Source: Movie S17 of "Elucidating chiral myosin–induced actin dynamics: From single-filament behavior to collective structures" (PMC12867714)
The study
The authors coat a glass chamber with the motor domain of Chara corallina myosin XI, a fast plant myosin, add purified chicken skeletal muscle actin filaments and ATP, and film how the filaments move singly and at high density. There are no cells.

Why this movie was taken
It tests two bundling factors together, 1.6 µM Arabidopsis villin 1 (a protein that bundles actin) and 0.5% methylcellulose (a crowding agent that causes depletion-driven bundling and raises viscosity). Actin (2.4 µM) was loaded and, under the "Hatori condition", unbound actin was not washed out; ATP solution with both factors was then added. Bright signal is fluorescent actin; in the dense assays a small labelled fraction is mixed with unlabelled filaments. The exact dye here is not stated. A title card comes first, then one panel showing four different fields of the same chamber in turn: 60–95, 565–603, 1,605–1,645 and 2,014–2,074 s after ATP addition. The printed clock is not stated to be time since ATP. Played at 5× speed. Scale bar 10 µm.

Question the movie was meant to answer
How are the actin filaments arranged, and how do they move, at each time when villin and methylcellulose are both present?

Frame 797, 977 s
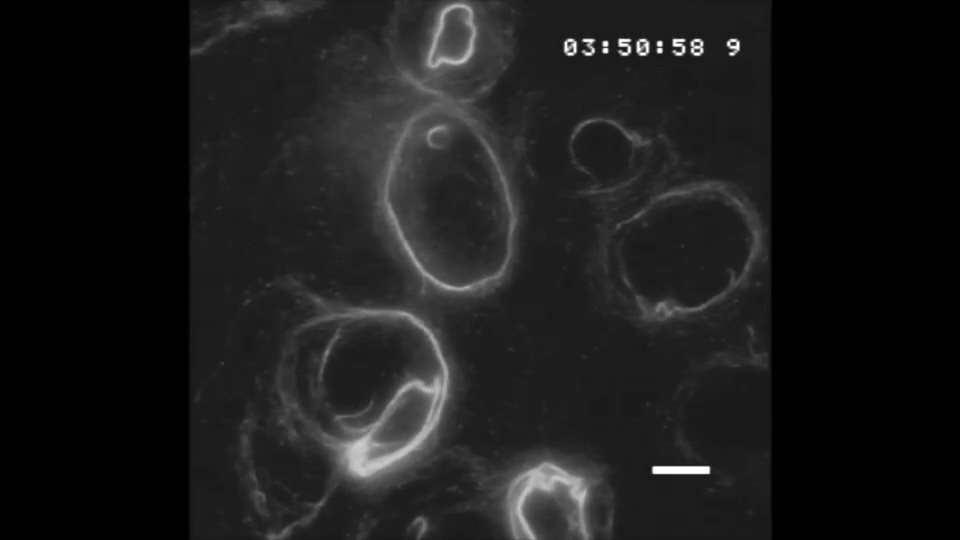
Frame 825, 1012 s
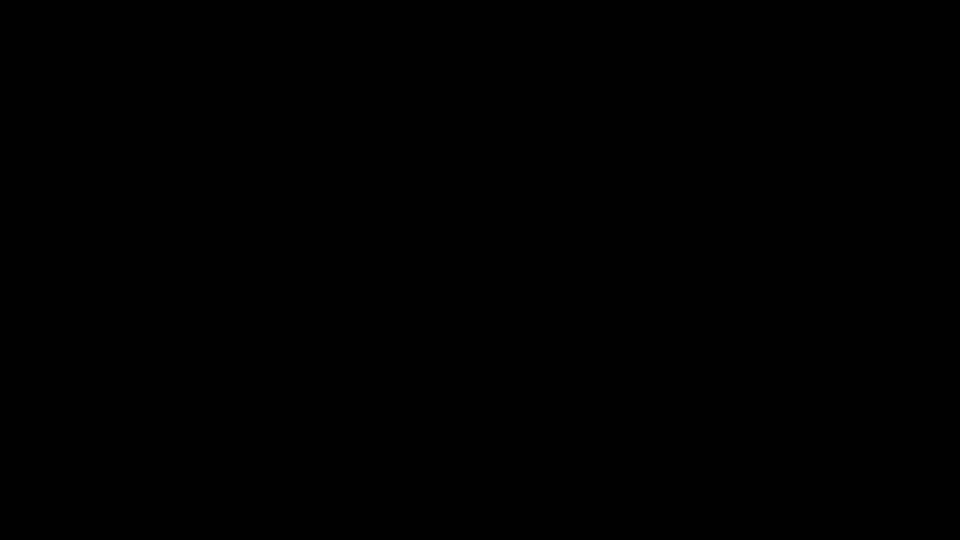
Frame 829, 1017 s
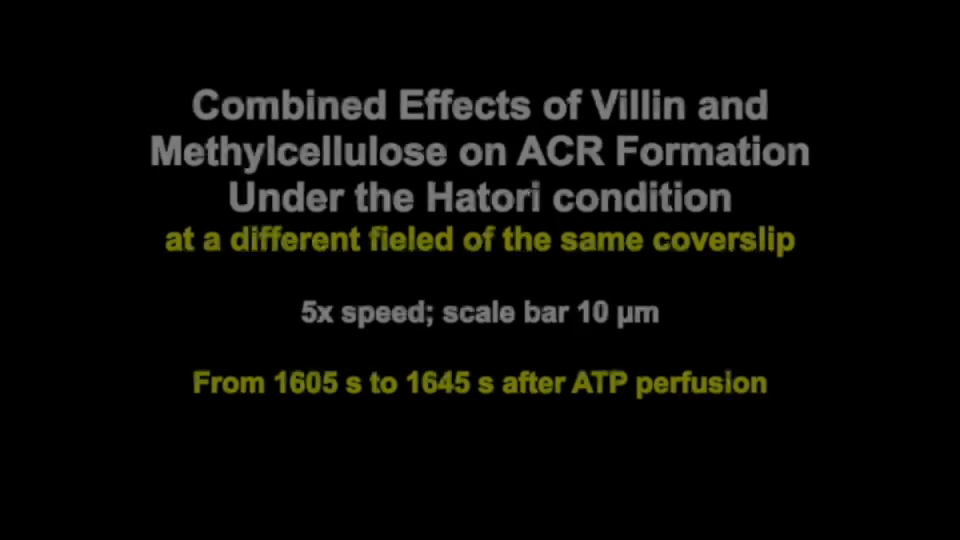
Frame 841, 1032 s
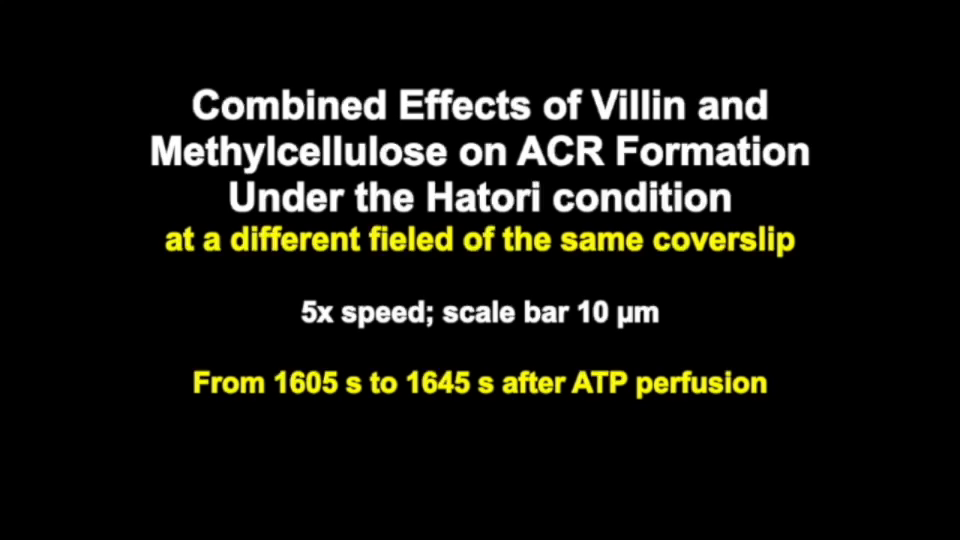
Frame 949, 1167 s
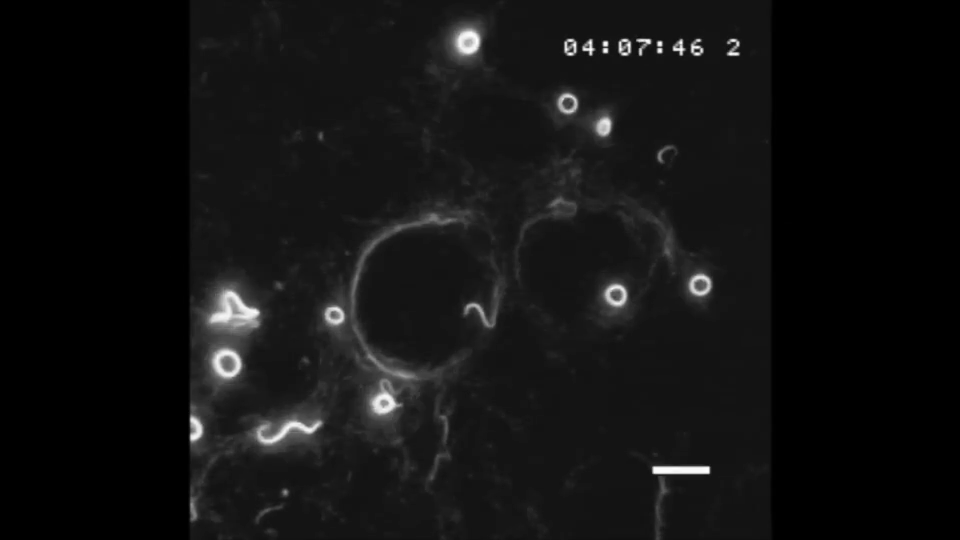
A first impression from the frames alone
Wide rings all turn clockwise, but compact rings turn either way. Seen: all ten wide rings or loops that could be judged circulate clockwise. Of the compact rings, 16 turn clockwise and nine counterclockwise, sometimes as neighbours in one chamber on one motor. Each compact ring followed keeps its direction. Knowledge: the study's other movies show single filaments curving clockwise on this motor. Inference: a weak turning bias per filament may be summed over long, gently curved streams and so sets wide-ring handedness. A bundle that folds sharply onto itself may instead lock in whichever way its tip was deflected. Handedness would then depend on the route of closure and would be lost as villin and crowding shift the system to tight bundles.

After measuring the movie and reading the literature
Small actin rings turn both ways
In one chamber of a plant motor that normally makes actin turn clockwise, 9 of 27 small rings formed with villin plus methylcellulose turned steadily counterclockwise, although the paper says such rings turn clockwise.

What could not be tested comes first. No counterclockwise ring was caught forming, the condition was filmed in one chamber, and its nearest control differs in washing and age as well as methylcellulose. The direction count is therefore seen; its cause is not.

The motor bends single actin filaments clockwise, and the paper describes all ring types as turning clockwise. In the villin plus methylcellulose movie, unwrapping each compact ring and correlating it with itself through time gave 18 clockwise and 9 counterclockwise of 27 wholly in view, with both senses adjacent in one frame. One of the nine becomes unreadable once a bundle merges with it. All 23 clean rings kept their sense throughout. Stroboscopic error is unlikely: clockwise and counterclockwise rings run at 1.60 and 1.44 um/s, angular rate falls with radius, and a free bundle travels at 1.79 um/s.

The first reader's contrast with wide rings is weak. All nine scored are clockwise, but against 18:9 this gives p=0.076. The stronger contrast is with villin alone: 32 of 32 rings of the same size have a clockwise sign, about 24 of them clearly (p=0.0004). Its coarser frame interval makes that control less secure than the main movie. Rings without villin also read clockwise, by a less independent measurement. Within the main movie radius does not differ with direction (p=0.53). So size alone does not explain the loss of handedness. Nor is the filament bias weak: 18 deg/um implies a radius near 3 um, similar to the compact rings.

What survives is the idea that the route of closure sets direction. One free bundle ran about 43 um with almost no net turn, then bent left and later right. Inference: cohesive bundles close whichever way they happen to fold and are then locked. A serious rival is that the counterclockwise minority reported inside clockwise rings (11%) is sorted into rings of its own. Field 3, where wide rings are dissolving, has 5 counterclockwise of 7 against 4 of 20 in field 4 (p=0.024), which fits the rival better; yet 9 of 27 exceeds 11% (p=0.0017).

The SI text and Fig. S11 legend state clockwise rotation for these rings; Fig. 4 shows stills of the villin-alone case. I found no direction count. The source paper is the only one I opened; searches found no report of whole rings reversing sense on a chiral myosin, though mixed senses on achiral motors are known to me from memory. This is a solid unreported observation in one chamber, with a plausible but untested cause.

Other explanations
1. CCW rings are seeded by the CCW minority inside wide rings, sorted out by villin. For: the paper finds 11% CCW filaments in mature rings; wide-ring kymographs carry 18-30% counter-moving power, a crude upper estimate with no null control; field 3, where wide rings dissolve, has 5 CCW of 7 against 4 of 20. Against: 9/27 exceeds 11% (p=0.0017); no shedding was seen. About 30%; can act with the main explanation.
2. A local or single-chamber accident (a patch of altered surface, ageing, flow). Both fields hold both directions, but replication is unknown. About 15%.
3. Rings detach and re-land upside down. No flip or sign change was seen. About 5%.
4. Aliasing or a counter-travelling shape wave in S17. Against: similar speeds, 1/radius scaling, agreement of modes and lags, match to free-bundle speed. About 2%. In the S14 control (0.67 s frames) this is less firmly excluded: its rings come out near 1 um/s while S2 rings move near 6 um/s (my estimate), though the larger S14 rings also drift CW.
5. Image mirroring: excluded, both directions share one frame.

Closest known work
PMC12867714 (source paper; the only paper opened). Same: rings, motor, clockwise single filaments, and a CCW minority of filaments within CW rings. Different, and left as new: whole small rings turning CCW under villin + methylcellulose, 9 of 27.
Search openings only, not opened: PMC10374968 (Drosophila Myo1D drives filaments in leftward circles; single filaments, no rings); PMC10646037 (myosin IC turns a filament about its own axis); PMC5489493 (dense actomyosin collective motion); PMC2443286 (methylcellulose bundles actin, no motors).
From memory, not tested: crosslinked actin rings on muscle myosin and microtubule spools turn both ways on weakly chiral motors. My searches did not retrieve those papers, so prior reports of mixed senses are not excluded.

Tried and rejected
Aliasing at 0.5 s in S17: rejected. Size as the cause: not supported. Two apparent zero-rotation rings in field 4 became clearly CW after slow drift and brightness change were removed. Left unscored as unreadable: edge rings (204,0) and (395,539) in field 4 and the clump (604,127) in field 3. Inner loops of field 2 left out: two drift CW, one is inconsistent between lags. Wide-compact contrast: tested, not significant with fully visible rings. Checks returned no result; a check gave only the scale bar.

